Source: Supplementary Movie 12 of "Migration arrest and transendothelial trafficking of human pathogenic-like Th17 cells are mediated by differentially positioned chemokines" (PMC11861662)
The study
The authors sort subgroups of CD4+ T cells from the blood of healthy human donors by their surface chemokine receptors, perfuse them over cultured human endothelial cell monolayers in flow chambers, and test what individual receptors do by blocking them.

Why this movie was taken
It is the untreated control for an experiment with maraviroc, a CCR5 antagonist; no maraviroc is used here. The T cells are the CCR6-high, CCR2-positive subgroup. The monolayer is human umbilical vein endothelial cells (HUVECs) on fibronectin, activated with TNF-α for 18-20 h. Single panel, transmitted-light DIC, 20x objective, greyscale, with no fluorescent marker. T cells are perfused at 37 °C at a shear stress of 0.75 dyne/cm² for 4 min, then 3 dyne/cm² for 16 min. The printed clock (h:min:s) runs from 0 to about 20 min; the file has 99 frames, so about 12 s apart on average, although the methods give acquisition at four frames per second. Scale bar 50 µm.

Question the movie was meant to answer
How do these T cells behave on the activated endothelial monolayer under flow when CCR5 is not blocked?

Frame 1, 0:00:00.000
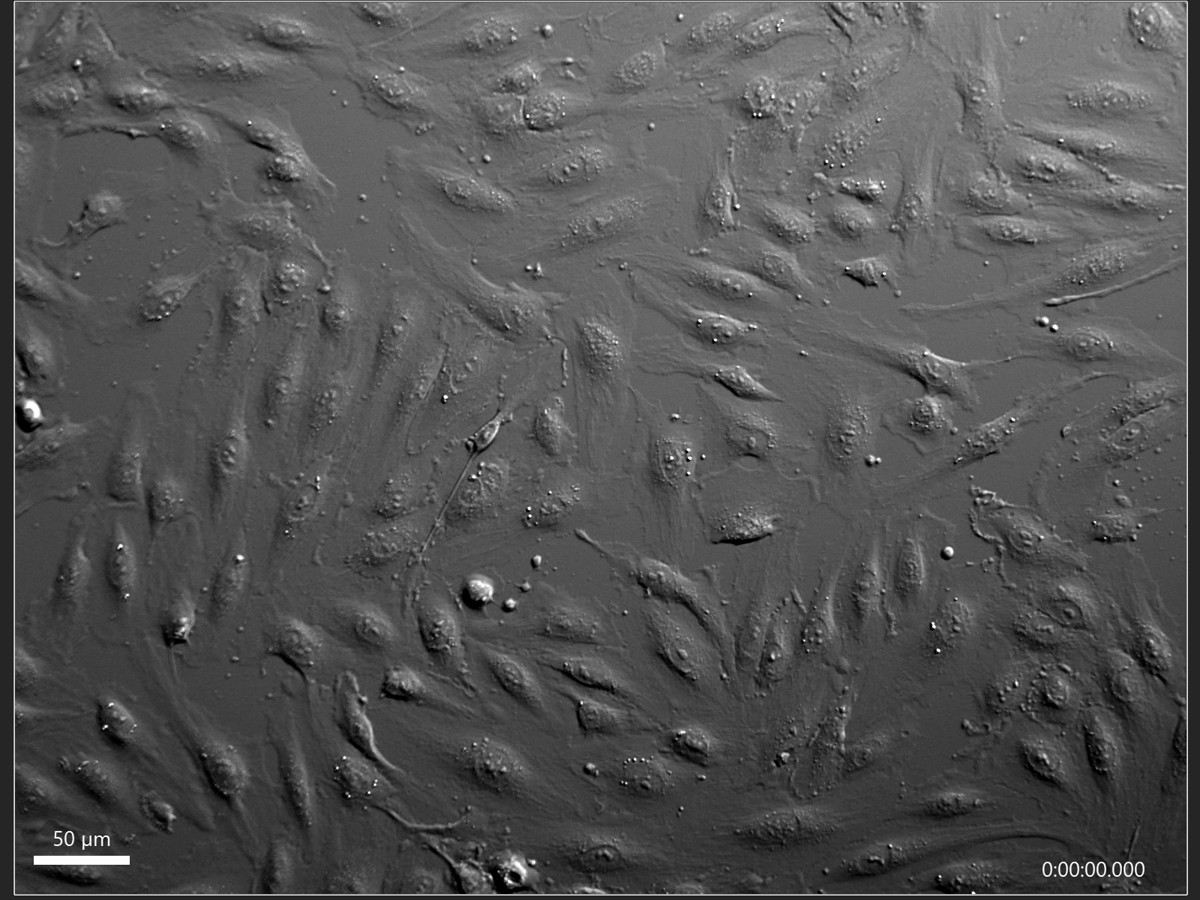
The system is a model of an inflamed venule wall: a HUVEC layer on fibronectin, over which human CCR6-high, CCR2-positive CD4+ T cells will be perfused. From other work, TNF-α makes endothelium display E-selectin, VCAM-1 and ICAM-1 and produce chemokines. Selectins and VCAM-1 slow passing T cells, chemokine receptors signal their integrins into high affinity so that they arrest, and the cells then polarise, crawl and may squeeze through to the basal side. The low shear gives T cells time to be captured; the fourfold rise then tests whether their bonds hold. With CCR5 left free, this run sets the baseline for maraviroc.

At time zero the endothelium is essentially bare of T cells. The HUVECs are spread and many are elongated, with thick, granular nuclear regions and very thin margins, a shape common after TNF-α. Some smooth areas between them could be thin lamellae or uncovered fibronectin; DIC cannot easily separate these, and it matters because a T cell on exposed matrix has not crossed endothelium. The few round bodies are ambiguous: the small ones may be early T cells or debris, and the larger ones are probably rounded or dying endothelial cells. No polarised, crawling T cell is evident yet.

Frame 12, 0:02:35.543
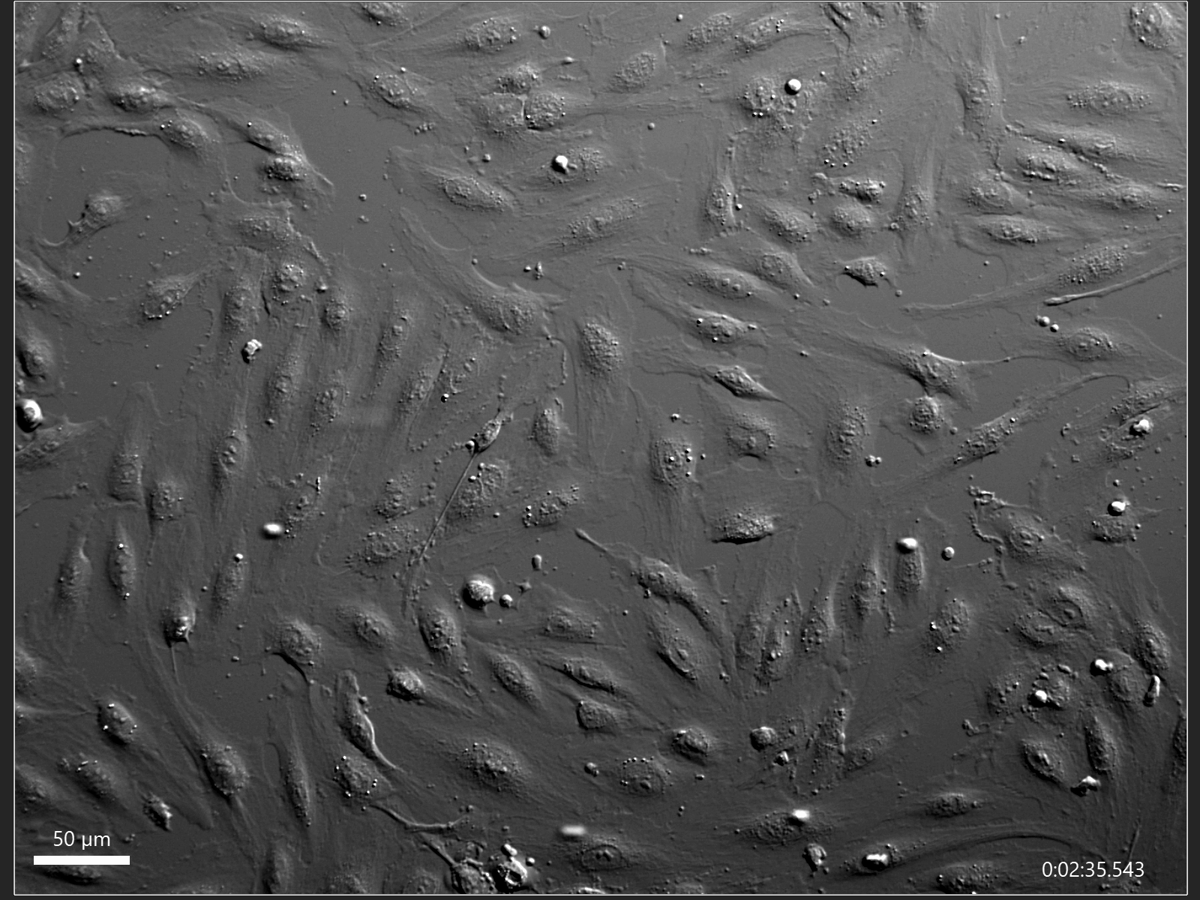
The activated endothelium is now capturing T cells and converting some of them within seconds from passing cells into arrested, migrating ones. About a dozen bright cells are on the monolayer, while others appear as streaks or short smears that share one axis, so they are still drifting or rolling with the flow. Several round cells seen midway were soon gone, so not every contact holds.

Cells that stay usually become elongated or lobed within about 30 s, suggesting that chemokine signals have activated integrins and reorganised actin. One crawled about 18 µm past an endothelial nucleus in 100 s, across the streak axis, so it was not simply pushed by flow. Another stays round despite holding position, showing that arrest can precede polarisation.

A few attached cells look greyer and flatter, probably from spreading; crossing is not established. The small round bodies present at the start have stayed put and unchanged, so they are probably debris rather than early T cells. Nothing here isolates CCR5's contribution.

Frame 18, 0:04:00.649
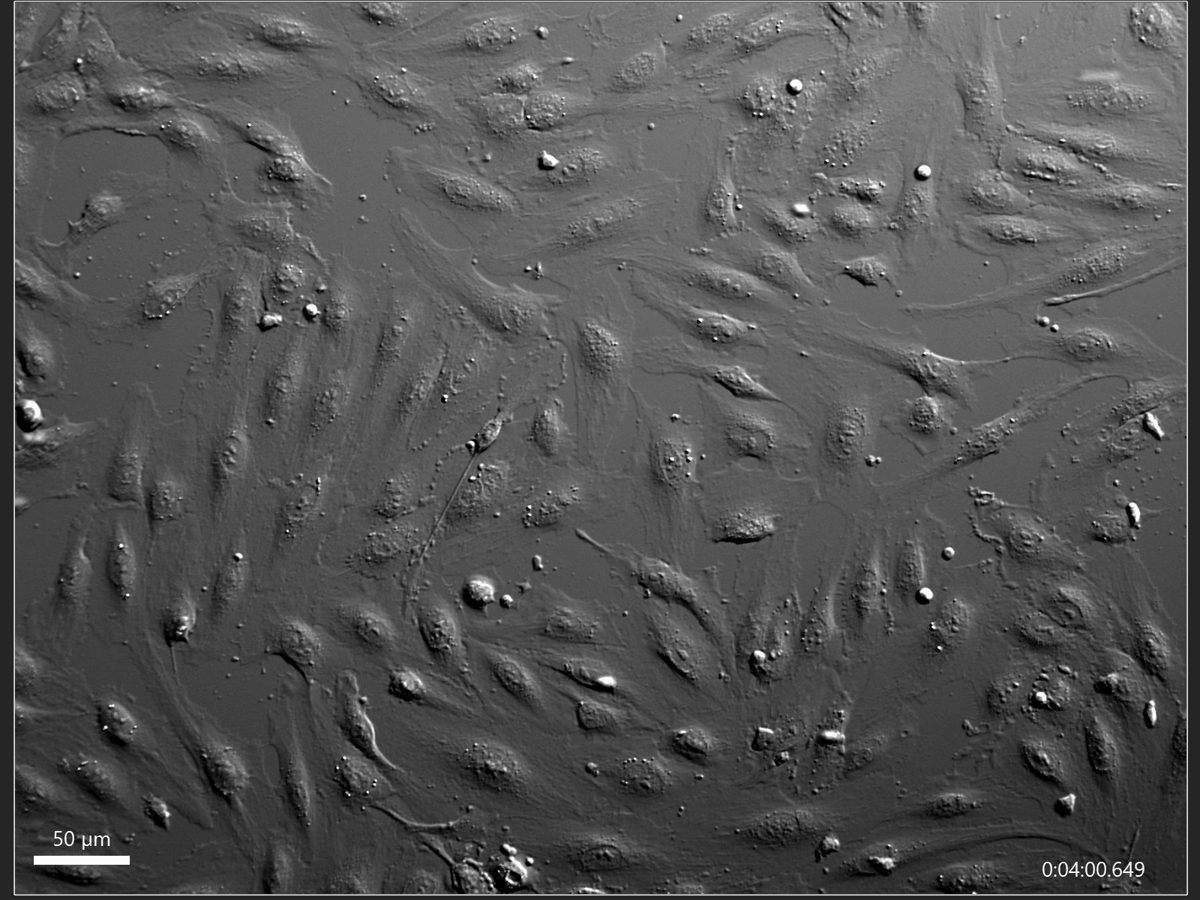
The low-shear capture phase is ending with a growing set of firmly held T cells, while many contacts still fail: several round cells at the previous time were gone within about 14 s, and new round or smeared cells keep taking their place.

Among cells that held, polarisation is progressing. Two near the edge of the lower-right endothelial cluster changed from compact to elongated, and another crawled about 18 µm in 85 s, consistent with integrin adhesion coupled to actin-driven movement. A newly arrested neighbour has stayed round for about a minute, so the delay before polarisation varies between cells.

One T cell beside an endothelial nucleus changed from bright and lobed to a dim, low-relief body over about 40 s. It is probably flattening or starting to move beneath the endothelium; DIC cannot yet separate these. Resistance to the higher shear remains untested, because the step is only now due.

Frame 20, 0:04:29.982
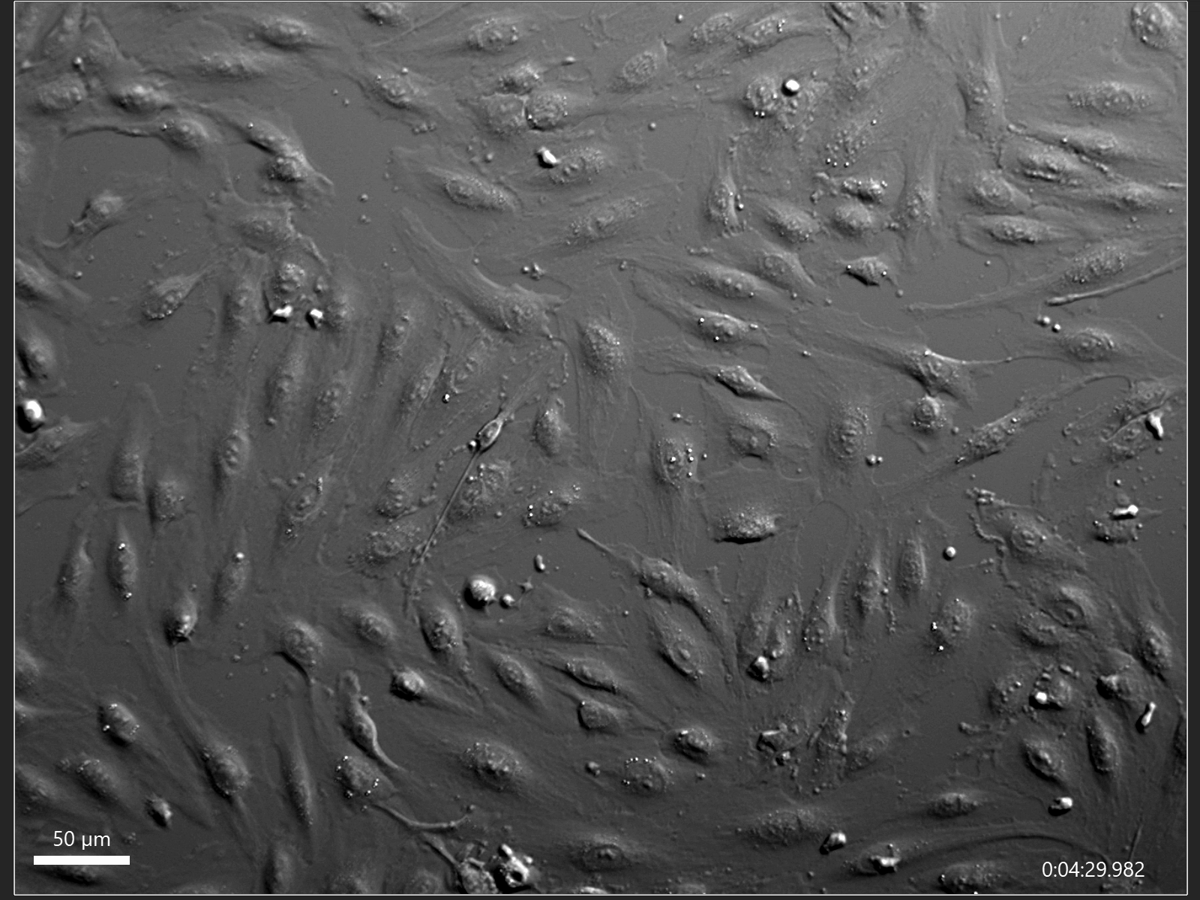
The fourfold shear step has probably just taken effect, and it separates weakly tethered T cells from firmly adherent ones. Within about 15 s, three compact cells and several flow-smeared cells vanished. Turnover was already common at low shear; what is new is that no fresh round or smeared cells replaced them. Higher force probably shortens tether lifetimes and hinders capture, though cells may also now pass too fast to register.

All fourteen T cells that had already settled held, including the elongated or lobed ones, as expected if activated integrins anchor them. A round cell near an upper endothelial nucleus slipped only about 3 µm along the flow axis, and another round cell in the lower-right cluster did not move, so resistance does not require obvious polarisation.

Cells continue remodelling under load: a round cell beside an already lobed neighbour became angular, and an elongated cell at the right swung roughly 90° toward the flow axis. Another nearby stayed nearly perpendicular to flow, so drag alone does not set orientation. One lower-central cell keeps losing brightness, an early hint of flattening or crossing.

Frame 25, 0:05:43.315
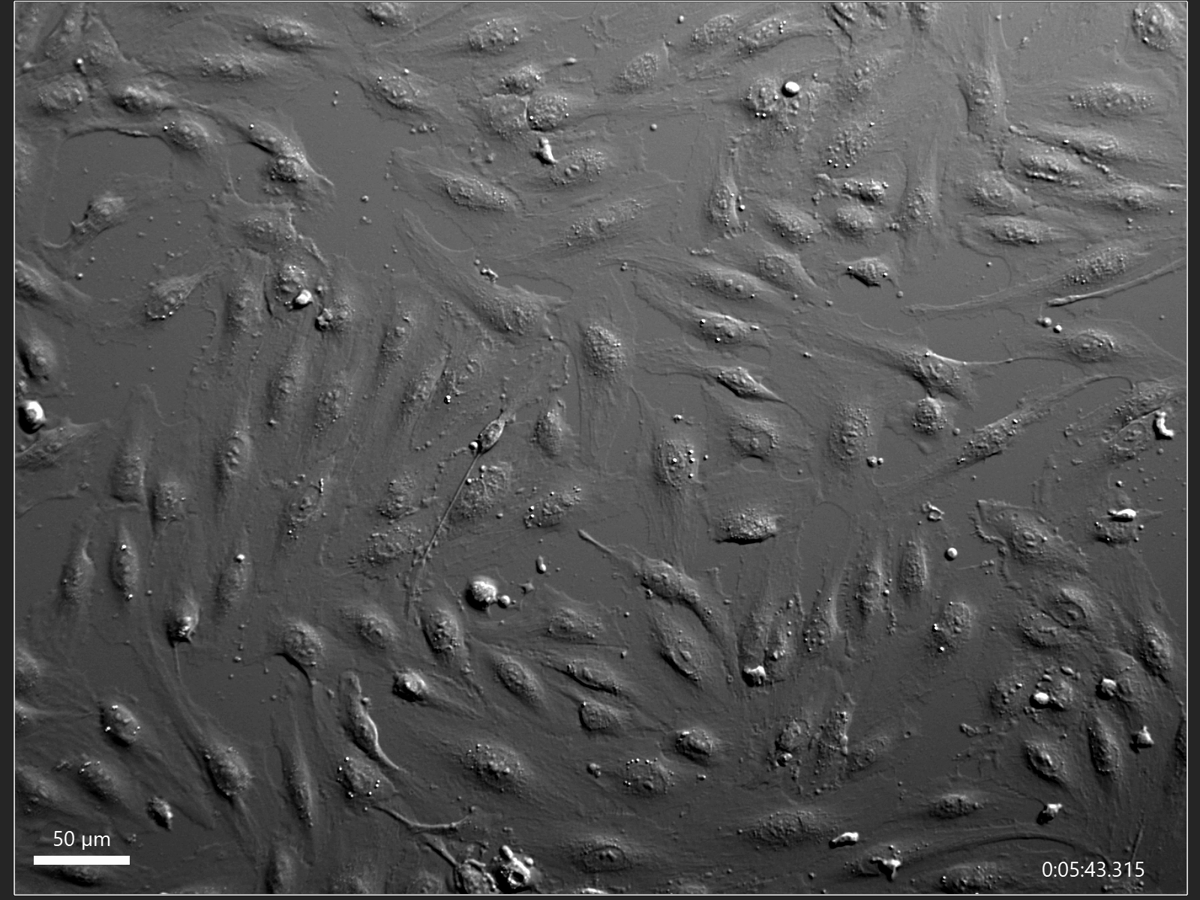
The T cells that survived the step to higher shear are now in a crawling and probing phase, and one gives the first sign of diapedesis. In the lower-central endothelium, a cell whose brightness had been fading since before the step loses it completely by about 5:00, yet leaves a textured, low-relief body that starts to shift. Stepwise darkening of this kind was scored as transmigration in a similar HUVEC flow assay, with confocal confirmation that T cells were under the monolayer (PMC5869018); a cell flattened on top is still possible here. The others have held for over a minute, and no lasting new arrests appear.

These cells reshape continually. One beside an upper-left endothelial nucleus advanced about 13 µm in 73 s, roughly 10-11 µm/min, while its neighbour became dimmer. At the right, an elongated cell shifted about 11 µm and contracted into a lobed body, and another bent into a curve. Such extension and shortening probably reflects actin protrusion, myosin contraction and integrin turnover. The round cell near an upper nucleus still neither crawls nor polarises, so firm arrest does not commit a cell to migrate.

Dimming alone is not proof, because one low-relief cell in the lower-right cluster became bright again. An irregular fragment tears off an endothelial edge and moves about 27 µm within 30 s, too fast for typical crawling and probably flow-driven.

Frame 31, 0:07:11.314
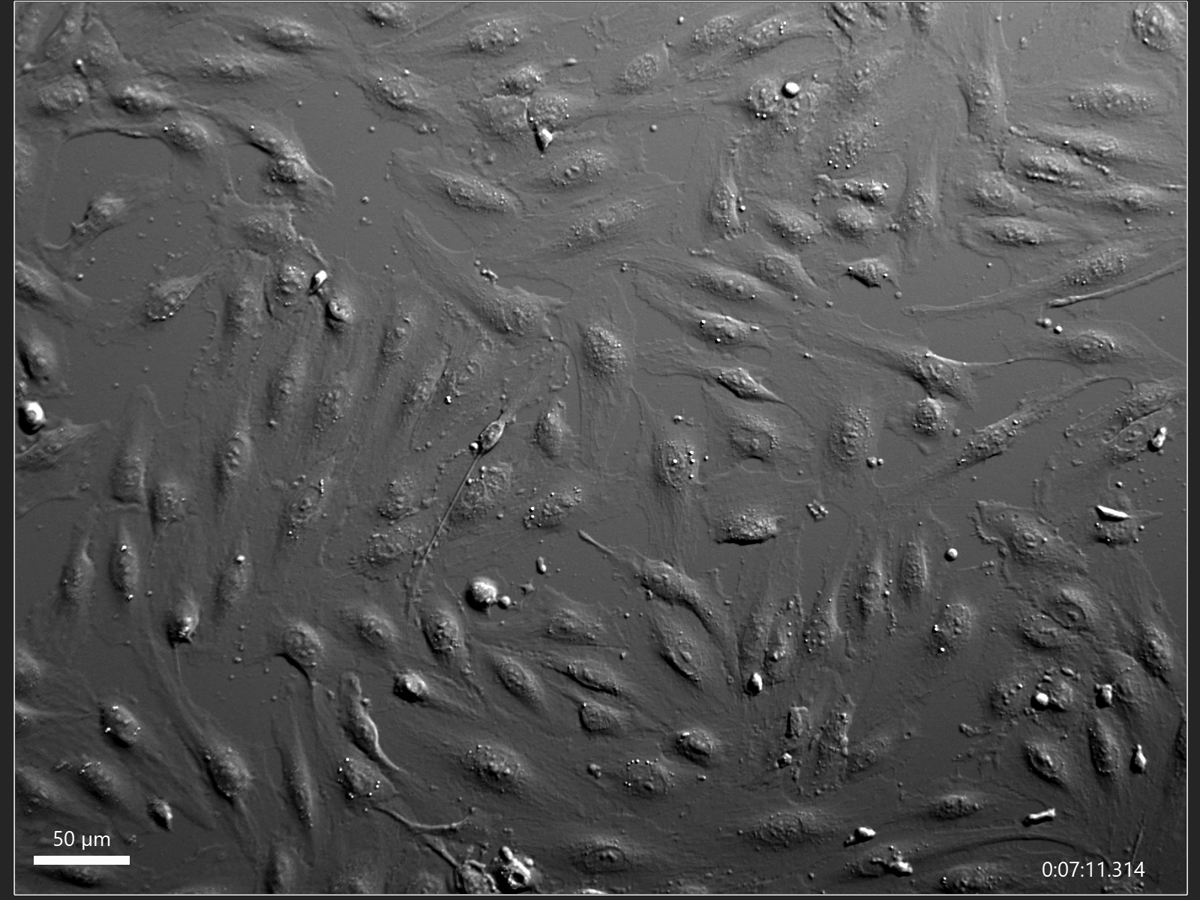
The T cells that resisted the shear step are still crawling, and firm adhesion is not pinning them in place. Nearly every attached cell seen at the previous time is still held 88 s later, with no clear loss and no clear new arrest.

Beside the upper-left endothelial nucleus, the leading cell advanced about 14 µm (roughly 10 µm/min), and its dimmer neighbour moved about 7 µm and regained relief, so its dimming was not lasting evidence of crossing. Lower-right cells took different routes: one stretched and moved about 11 µm across the flow axis, and another went about 7 µm along it. The curved cell at the right straightened. These gradual, divergent paths suggest actin-driven steering rather than drag.

The loose irregular fragment behaved differently, jumping about 55 µm in 15 s and then lodging. If it reports the flow direction, the leading upper-left cell is crawling partly upstream, as CD4 T cells do on ICAM-1 and at first on activated HUVECs (PMC6527389). The round cell near the upper nucleus still does not polarise.

The darkened lower-central cell is the best crossing candidate: it stays low in relief and moves about 10 µm with its outline intact. That favours migration beneath the endothelium over a passing flattening, though DIC cannot prove depth.

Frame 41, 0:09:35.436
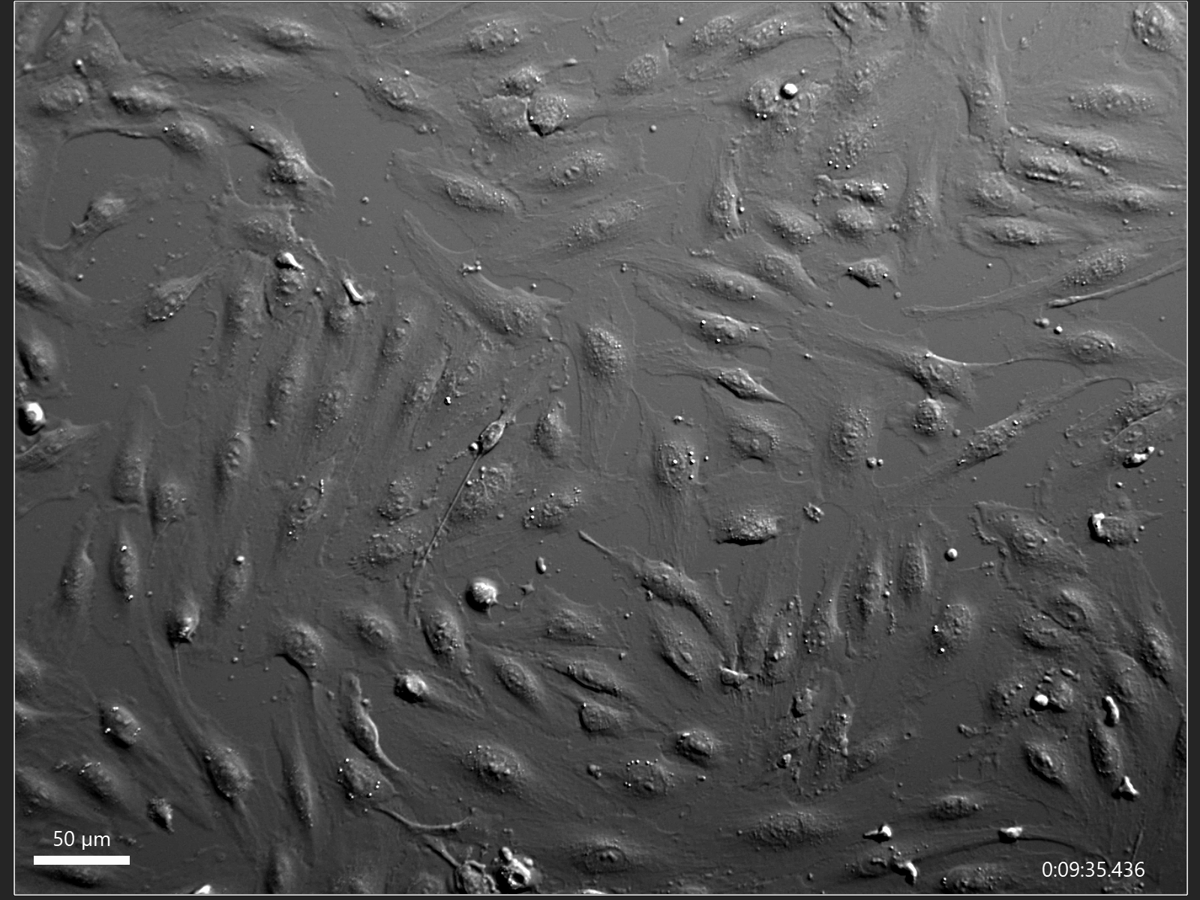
More adherent T cells now show what looks like diapedesis. Beside an upper-central endothelial nucleus, one shrinks to a bright tip over about 70 s, then leaves only a broad, low-relief outline. This is what a leading front spreading under the endothelium, with the rear following, would look like. In the lower-central endothelium, a second cell loses part of its bright relief between about 7:30 and 8:40, spreads, and creeps about 12 µm while ridges form in the endothelium around it. Its already darkened neighbour keeps its low relief and moves another 10 µm. The persisting, moving bodies argue against detachment, but flattening on top of the endothelium, or entry into a gap, remains possible.

Most other T cells hold and keep crawling. The upper-left pair separates, one moving about 18-20 µm (8 µm/min), the other about 15 µm as it elongates. Near the lower edge, another covers about 18 µm. At the right, one bends into a lobed shape against an endothelial nuclear region, probably probing it. The round cell near the upper nucleus and the one in the lower-right cluster stay unpolarised. So with CCR5 unblocked, crawling continues while crossing probably proceeds, unevenly between cells.

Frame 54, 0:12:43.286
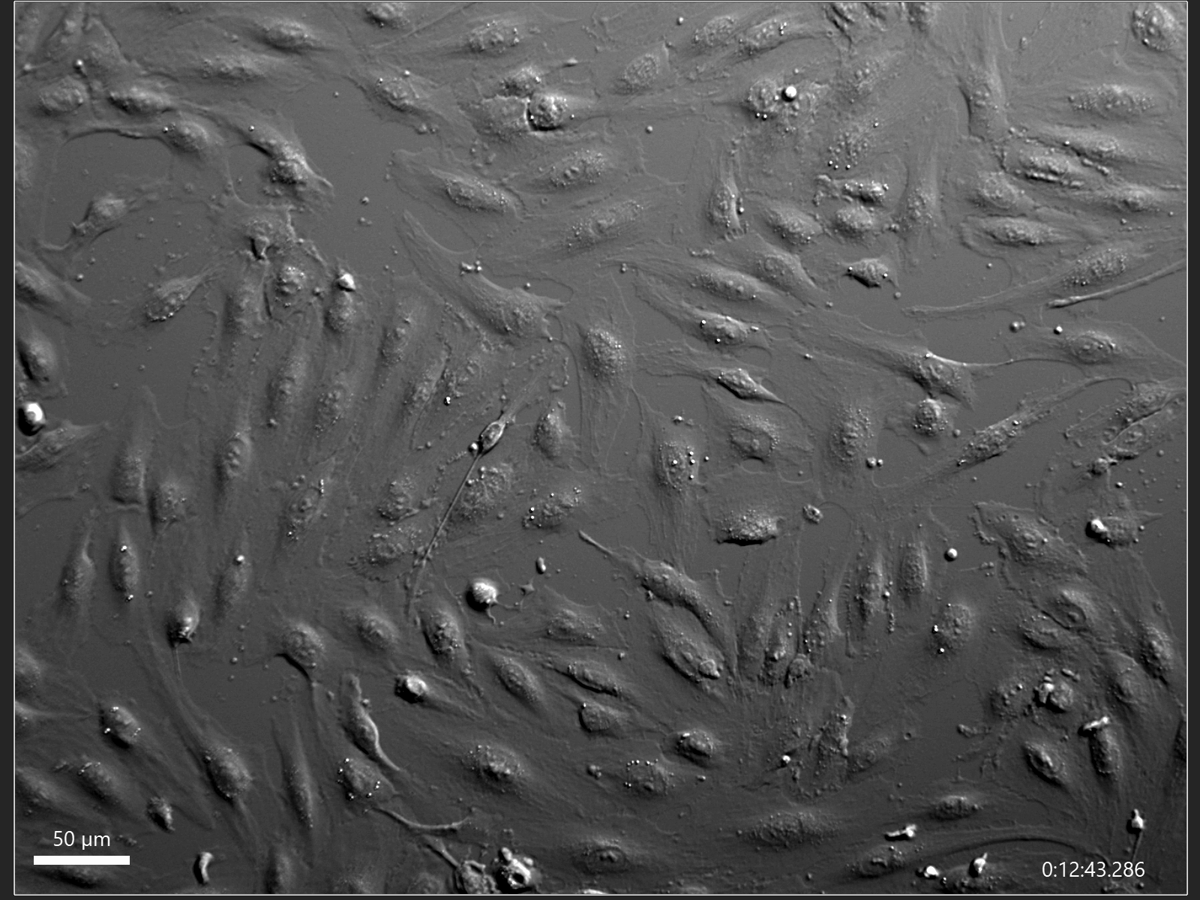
Diapedesis now looks like the fate of several crawling T cells, because they lose their bright relief yet leave bodies behind. The leading cell of the upper-left pair keeps crawling until about 11:15, then becomes a low-relief body beside an endothelial nucleus within about 45 s. At the right, another dims between about 10.5 and 12 min while shifting toward the flat endothelial margin. The best support is the low-relief body in the lower-central endothelium, which moves about 17 µm while changing shape, as a T cell beneath the endothelium would; its neighbour creeps about 13 µm. Beside the upper-central nucleus no bright crawling cell returns. Instead the nuclear region itself brightens and its texture swirls, without the strong shadow side a T cell on top casts, as if the T cell were pushing from below. In another DIC study, T cells under endothelium also lost their dark peripheral shadow (PMC5810271). A flattened cell on top remains possible in each case.

Other cells are still above the monolayer. One at the right extends across the surface, then retracts into a compact body, probably an unsuccessful probe. Another enters by crawling from the lower edge. In the lower-right cluster, a cell that had stayed round since about 1:25 becomes lobed after 11:44, probably polarising at last rather than crossing. The round upper cell remains unpolarised.

